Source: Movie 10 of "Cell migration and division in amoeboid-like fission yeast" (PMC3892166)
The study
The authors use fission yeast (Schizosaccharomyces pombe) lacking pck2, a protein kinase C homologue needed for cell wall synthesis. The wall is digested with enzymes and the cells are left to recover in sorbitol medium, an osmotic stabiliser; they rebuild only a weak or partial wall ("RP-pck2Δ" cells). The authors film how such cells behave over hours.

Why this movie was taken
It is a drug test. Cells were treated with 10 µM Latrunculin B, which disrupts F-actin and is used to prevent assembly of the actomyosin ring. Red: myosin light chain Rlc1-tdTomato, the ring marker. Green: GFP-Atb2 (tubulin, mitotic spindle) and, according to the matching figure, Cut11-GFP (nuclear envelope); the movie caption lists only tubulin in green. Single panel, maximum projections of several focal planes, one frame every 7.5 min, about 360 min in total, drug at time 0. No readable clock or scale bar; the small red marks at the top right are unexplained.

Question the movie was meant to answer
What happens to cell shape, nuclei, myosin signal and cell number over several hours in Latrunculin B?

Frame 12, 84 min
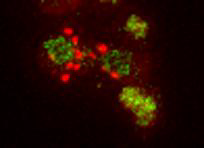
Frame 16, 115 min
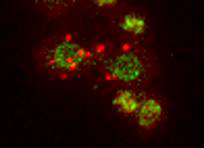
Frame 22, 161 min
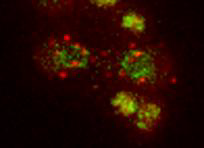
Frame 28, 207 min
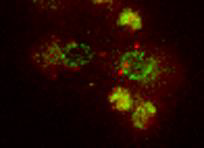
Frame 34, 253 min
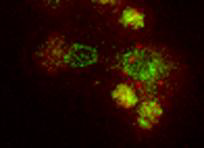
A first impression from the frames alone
One cell becomes two lobes and probably separates through a slowly thinning neck with no myosin ring. Seen: after one mitosis, cytoplasmic Rlc1 advances in the protrusion end while the broad end shrinks. Signal between the nuclei falls from a filled waist to a strand, and cannot be told from surroundings at 345 min. Rlc1 clumps leave the middle instead of gathering there, and the nuclei draw apart at 352-360 min with no spindle. Established: fission yeast cytokinesis normally needs an actomyosin ring and septum. Inference: a weak wall may let unequal expansion or flow pull a nucleated cell in two over hours, with nucleus placement by the spindle ensuring each part gets one. The slow time course suggests tube thinning rather than constriction. Latrunculin efficacy is not shown independently, and sealing is not seen.

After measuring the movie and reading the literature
Weak-walled yeast splits without a visible contractile ring
A fission yeast cell with a weakened wall, treated with an actin drug, pushes out a bulge that receives one nucleus and, almost six hours later, its contents part from the bulge with no myosin ring visible at the neck; the source paper already reports and counts this.

Fission yeast normally divides by closing an actomyosin ring while building a septum (established knowledge). Does a weak-walled pck2Δ cell in Latrunculin B split anyway, through a slowly thinning neck? First, what cannot be tested: this movie has no membrane, wall or actin marker, so sealing, septum and complete actin loss remain unknown. It shows one such cell.

In that cell, a single spindle at 38 min yields two nuclei, one in the old body and one in the bulge. Myosin signal in the old body falls while the bulge's rises (left 102 to 39, right 26 to 50, frames 8-26), although the left recovers to 50 by the end. Clumps leave the waist rather than gather: bright waist pixels drop from 187 at frame 9 to 40 at frame 20 and nearly none after frame 22. No ring-like band was seen. The waist stops being brighter than empty surroundings at about 207-253 min, earlier than the stated 345 min.

'Thinning' is not established. Loss of clumps, bleaching or flow would also dim a neck of constant width, and the authors outline a narrow neck already at 23-38 min. The ending is ambiguous. The green-free gap stays within 10-21 px over frames 40-46, then reaches 39 and 45 px; this late step survives three row bands and four thresholds. But the red gap opens more gradually (26, 34, 41, 45 px at frames 45-48). A sudden break is therefore not shown either. Drift is too small to explain the gap. A second protrusion brightens around the same time; towing by it is possible but rests on one cell.

Among five other movies, all undrugged, a protrusion parts in three: Movie 9, with the ring elsewhere, Movie 6, without a visible septum, and Movie 11. Movie 7 shows a non-protruding cell that stays single, and Movie 5 only migration. None repeats the drug test.

The source paper already reports the result. Figure 5A shows this cell, joined at 275 min and separated at 360 min. It counts 11 of 14 treated protruding cells dividing, against none of 36 wild-type, and proposes extrusion. Nuclear placement by the spindle is counted too (12 of 12).

One caution: Latrunculin A at 100 µM abolished protrusions, yet this cell makes a new one by 360 min, so some actin may remain. The sound conclusion is division without a detectable ring, not division proven to need no actin. Ring-independent division of wall-less bacteria is the nearest wider parallel opened.

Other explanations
(a) A gradually thinning tube (first reader): the gradual opening of the red gap fits; against it, the neck is drawn narrow from the start, clump loss and bleaching also dim the waist, and the green gap steps up late. Width unresolved; about 30%. (b) Still joined by a thin thread or wall collar: not excluded without a membrane marker; about 20%. (c) Residual actin at the neck: 100 µM latrunculin A abolished protrusions, yet this cell makes a new one by 360 min in 10 µM latrunculin B, so some actin may persist; different drug and dose, so not decisive. About 15% that it does the parting. (d) Bleaching or focus alone: rejected for the end (lobes hold at 47-52 while the waist falls), may add to the dimming. (e) Two pre-existing cells drifting apart: rejected; one spindle gives both nuclei. (f) Towing by the right lobe as it makes its next protrusion: see novel case.

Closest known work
Nearest: PMC3892166 (source, opened): same cell, same claim, with counts. Left as new: only a description of how the channels part over the last frames, in one cell. PMC4244569 (opened, passages): wall-less bacteria divide without FtsZ by blebbing, tubulation and spontaneous scission; same idea, different domain of life, driven by excess membrane synthesis. PMC5863765 (opened, passages): actin sets ring position in fission yeast spheroplasts; about ring assembly, no ringless division in the passages read. PMC5123018 (abstract opening only): Listeria L-forms multiply by vesicles and pearling. PMC3343096 (abstract opening only): model where traction, then passive tension and curvature, complete a furrow.

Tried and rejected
Automatic nuclear tracking: right tracker captured by debris; discarded. Phase-correlation script failed on a version error; replaced by template matching, which did not show the right lobe's jump. Gap measure unusable at f8-18, where it picks empty area on the right. My first reading of a plainly abrupt parting was narrowed after the threshold test: green supports a late step, red opens gradually. Neck width: not measurable. Duplicated frames and stage drift: rejected. Seven literature searches showed no other fission yeast report of this; search covers titles and abstracts only.

